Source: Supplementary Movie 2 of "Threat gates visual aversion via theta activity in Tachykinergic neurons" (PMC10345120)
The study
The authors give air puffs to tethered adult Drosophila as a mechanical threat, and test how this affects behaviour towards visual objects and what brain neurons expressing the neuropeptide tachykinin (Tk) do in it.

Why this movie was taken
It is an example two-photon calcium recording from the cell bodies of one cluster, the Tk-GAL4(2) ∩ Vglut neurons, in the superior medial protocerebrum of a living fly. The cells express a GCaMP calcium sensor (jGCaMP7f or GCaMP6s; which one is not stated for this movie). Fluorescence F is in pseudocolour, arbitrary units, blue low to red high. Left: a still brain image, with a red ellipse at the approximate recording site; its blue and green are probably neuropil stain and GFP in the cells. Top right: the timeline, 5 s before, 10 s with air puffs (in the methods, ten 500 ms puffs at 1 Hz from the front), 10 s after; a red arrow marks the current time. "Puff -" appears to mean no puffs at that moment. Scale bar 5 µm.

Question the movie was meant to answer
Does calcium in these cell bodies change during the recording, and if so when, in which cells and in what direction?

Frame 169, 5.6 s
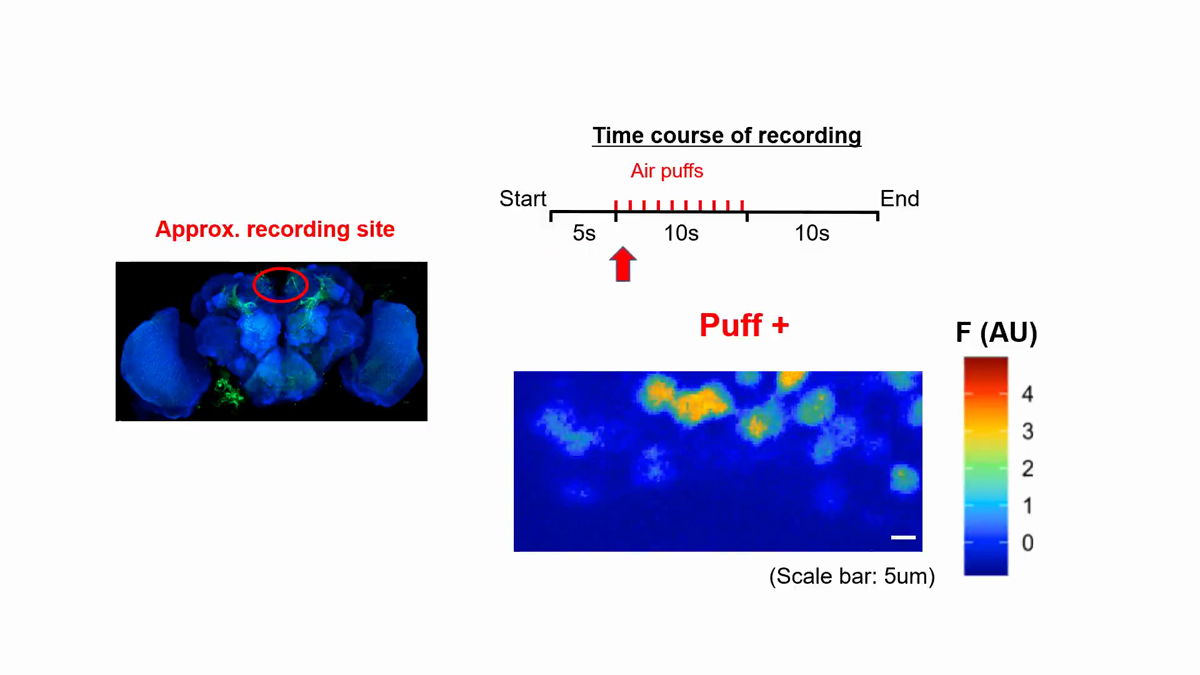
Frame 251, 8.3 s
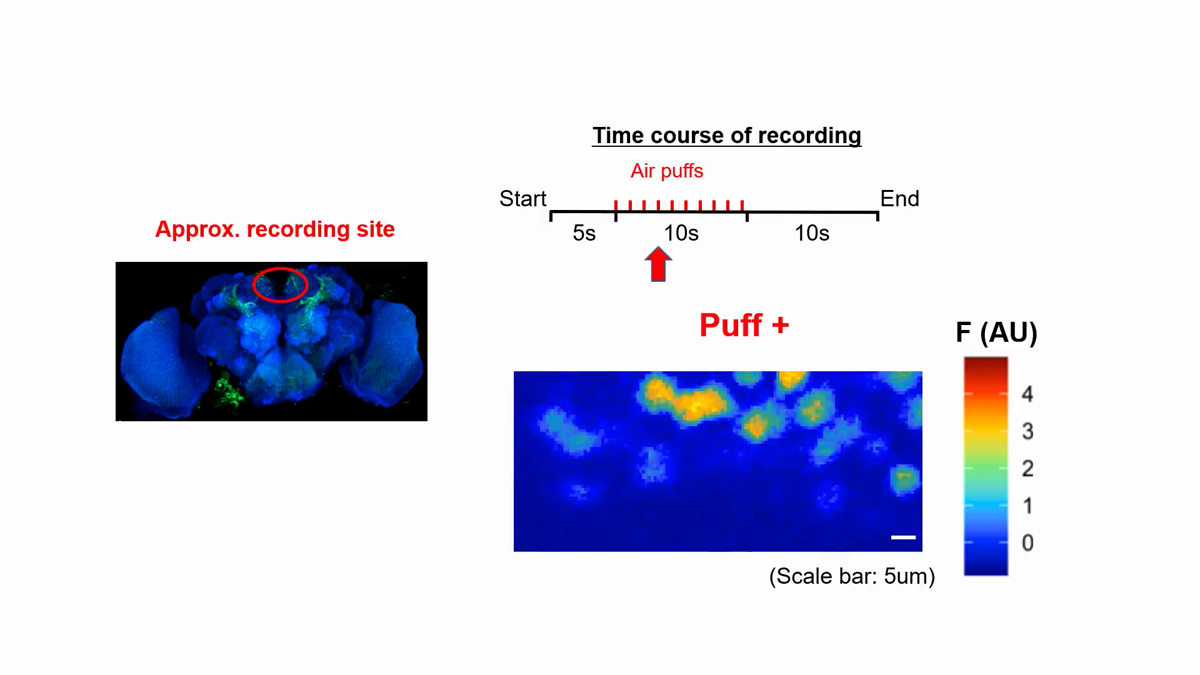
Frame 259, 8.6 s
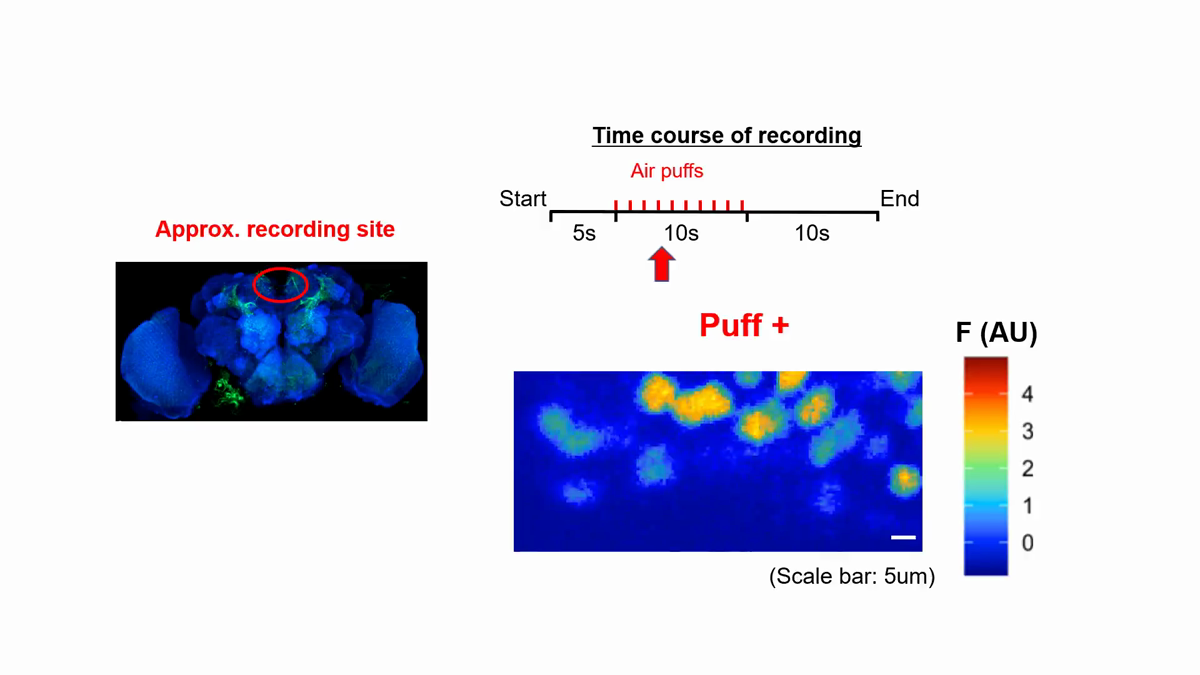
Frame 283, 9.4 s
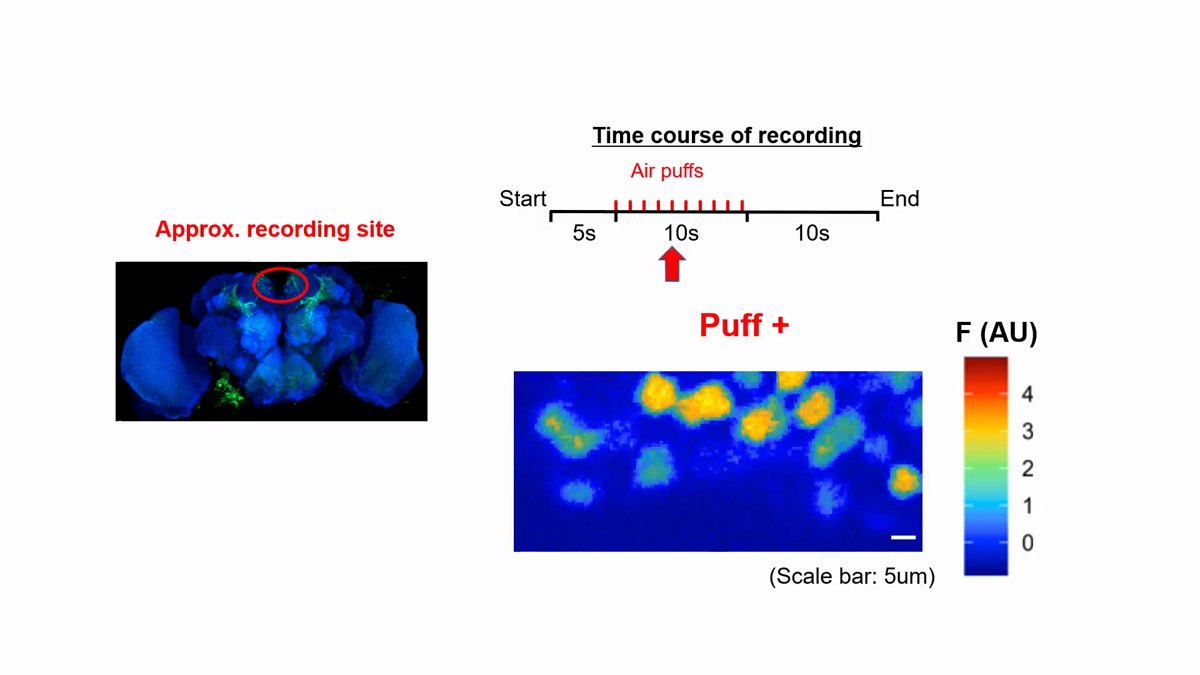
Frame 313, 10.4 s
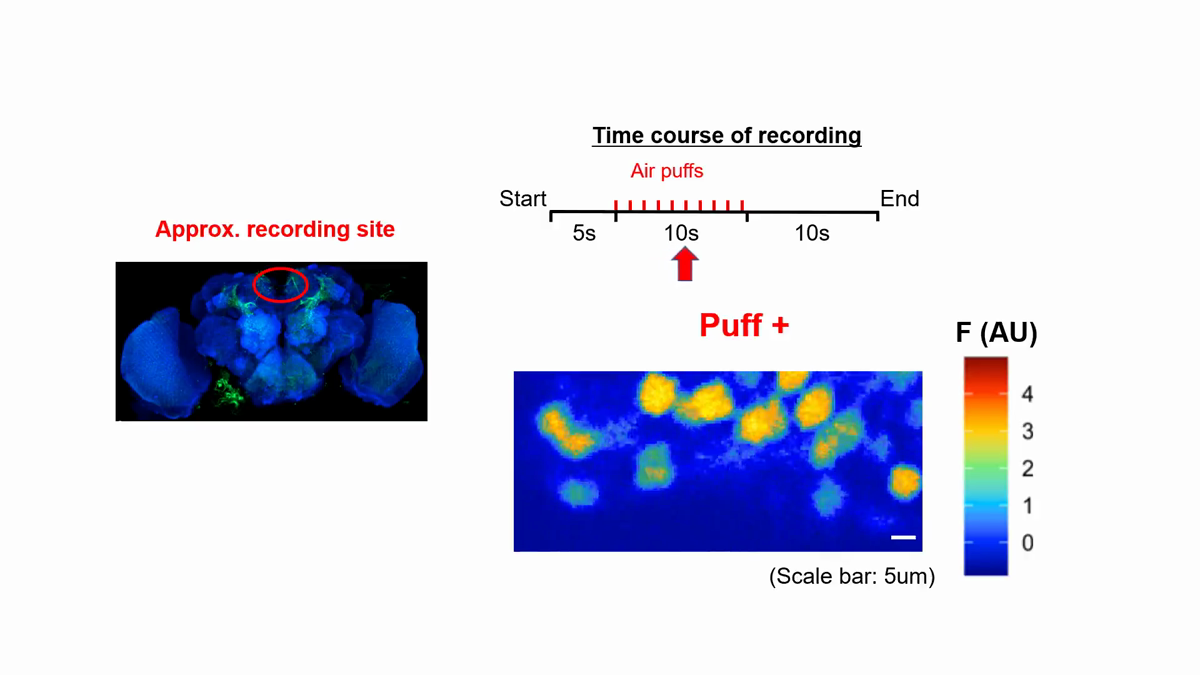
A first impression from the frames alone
A constant offset of about 3 s: ten response cycles begin and end about 3 s after the labelled puff period. Frames: the somata stay flat or dim slightly after the label switches on at about 5 s. They first rise near 8.1 s, and the last of ten rises peaks near 17.7 s, after the label has ended. The rises are about 1 s apart, matching the puff rate in the methods, and the arrow tracks movie time. Inference: because the cycle spacing is correct, the image stream is not played at the wrong speed; the mismatch looks like a pure shift at both onset and offset. The simplest reading is that the true puffs came about 3 s later than labelled. The biological alternative is a late-starting network that keeps the puff rhythm for about three cycles afterwards. This matters because any latency or persistent threat state read from this movie depends on it.

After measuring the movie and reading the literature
Movie's air-puff label is about three seconds early
In this one example movie the brain cells give ten once-per-second responses that start and stop about three seconds after the on-screen "Puff +" label, whereas the paper's graphs show responses that start and stop with the puffs, so the label is most likely out of step with the images.

The test that would settle this, a valve record synchronised with this recording, was not available. What follows rests on one movie of one fly and on the paper's plots.

Tachykinin neurons in this cluster brighten when the fly is hit by air puffs. In the movie the brightening does not line up with the puff label. The label is on from 5.07 to 15.13 s and the arrow follows movie time. There are 100 distinct images about 0.25 s apart. In the first three labelled seconds 0 of 9 cell regions respond; then 9 of 9 rise in the same image at 8.33 s. The dimming seen by the first reader is drift that began before the label. The averaged trace has ten rises about one second apart: a shoulder at 8.87 s and nine detected peaks, the last at 17.73 s, then a smooth decay. A train of ten puffs starting near 8.0 s fits best and a start at 5 s much worse, although nine or eleven puffs fit only moderately worse.

The first reader's interpretation is supported. The spacing agrees with the 1 Hz protocol, so playback speed is not the cause, and start and end are shifted alike. Motion and repeated images are excluded. A ripple under about 0.02 F in the first three labelled seconds would have been missed, and one region at the panel edge behaves differently late in the train.

The paper's plots favour a display fault over biology. In Fig. 5e the average cell rises at both puff bars and falls when they end. Fig. 5h and Supp. Fig. 5b rise at 5 s, and Supp. Fig. 5d, e show no three-second delay. The text puts the decline at the end of the puffs. Shifting the movie trace by about 3.3 s gives the same pattern. These plots are other recordings and averages. They also depend on the authors' own alignment, and Supp. Fig. 5e has a loosely scaled axis. A slip is thus plausible, but the plots are not a perfect control.

Seen: the mismatch and its regular form. Untested: its cause, whether untrimmed frames, a late valve in this trial, or hand animation. No other movie can test repetition.

The use of the finding is a caution: do not read latency or persistence from Supplementary Movie 2. It does not change the conclusion that puffs activate these cells, and it is not new biology. The deposited raw data, if they hold a stimulus trace, would decide it.

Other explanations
1. True late neural response that continues for about three cycles after the puffs: about 4%. It must skip three puffs in 9 of 9 ROIs, start within one image, then give ten cycles and keep the rate without input. Plots in the paper contradict it for the population; it is not excluded in this fly. 2. Wrong playback speed: about 2%. Onset at 5 s would need 6.6 images/s and cycles near 0.6 s, against the 1 Hz protocol (inference). 3. Air or valve delay normal for the rig: about 2%; Fig. 5 plots start at the bars. A delayed valve in this one trial is counted under the best explanation. 4. Motion, focus or repeated images: under 1%. Remaining about 1%: unknown.

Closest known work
Nearest paper opened: PMC10345120 (source). Same neurons and puff train, 1 Hz ripple on a rising signal, slow decay; differs in having no 3 s delay in its plots. Left as new: only that the movie's label disagrees with its images. PMC7793622 (opened, passages only): airflow responses of ventral P-FN neurons; other cells, and the passages gave no latency, so no test. PMC4023023 (opened, passages only): GCaMP in antennal Johnston's organ neurons; no latency found either. PMC3459902 (search result, not opened): serotonergic neurons in puff-evoked flight; a different question.

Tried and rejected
Wrong playback speed (period fit). Repeated images (noise correlation). Motion or focus jumps (registration). Label-evoked dimming (slope no steeper after the label). Hidden ripple at 5-8 s (injection test; sensitive to about 0.02 F, not to 0.01 F). Other puff counts (N=7-13 listed for 7-12; ten best, nine and eleven moderately worse). Using panel width or native pixel size to tell the sensor: dropped, scale bar and block size disagree and the scale-bar detection in a check failed. The 4 images/s and 5/10/10 s schedule resemble the Fig. 5h GCaMP6s set, but down-sampled jGCaMP7f is not excluded. Not done: per-ROI count of post-label ripple.

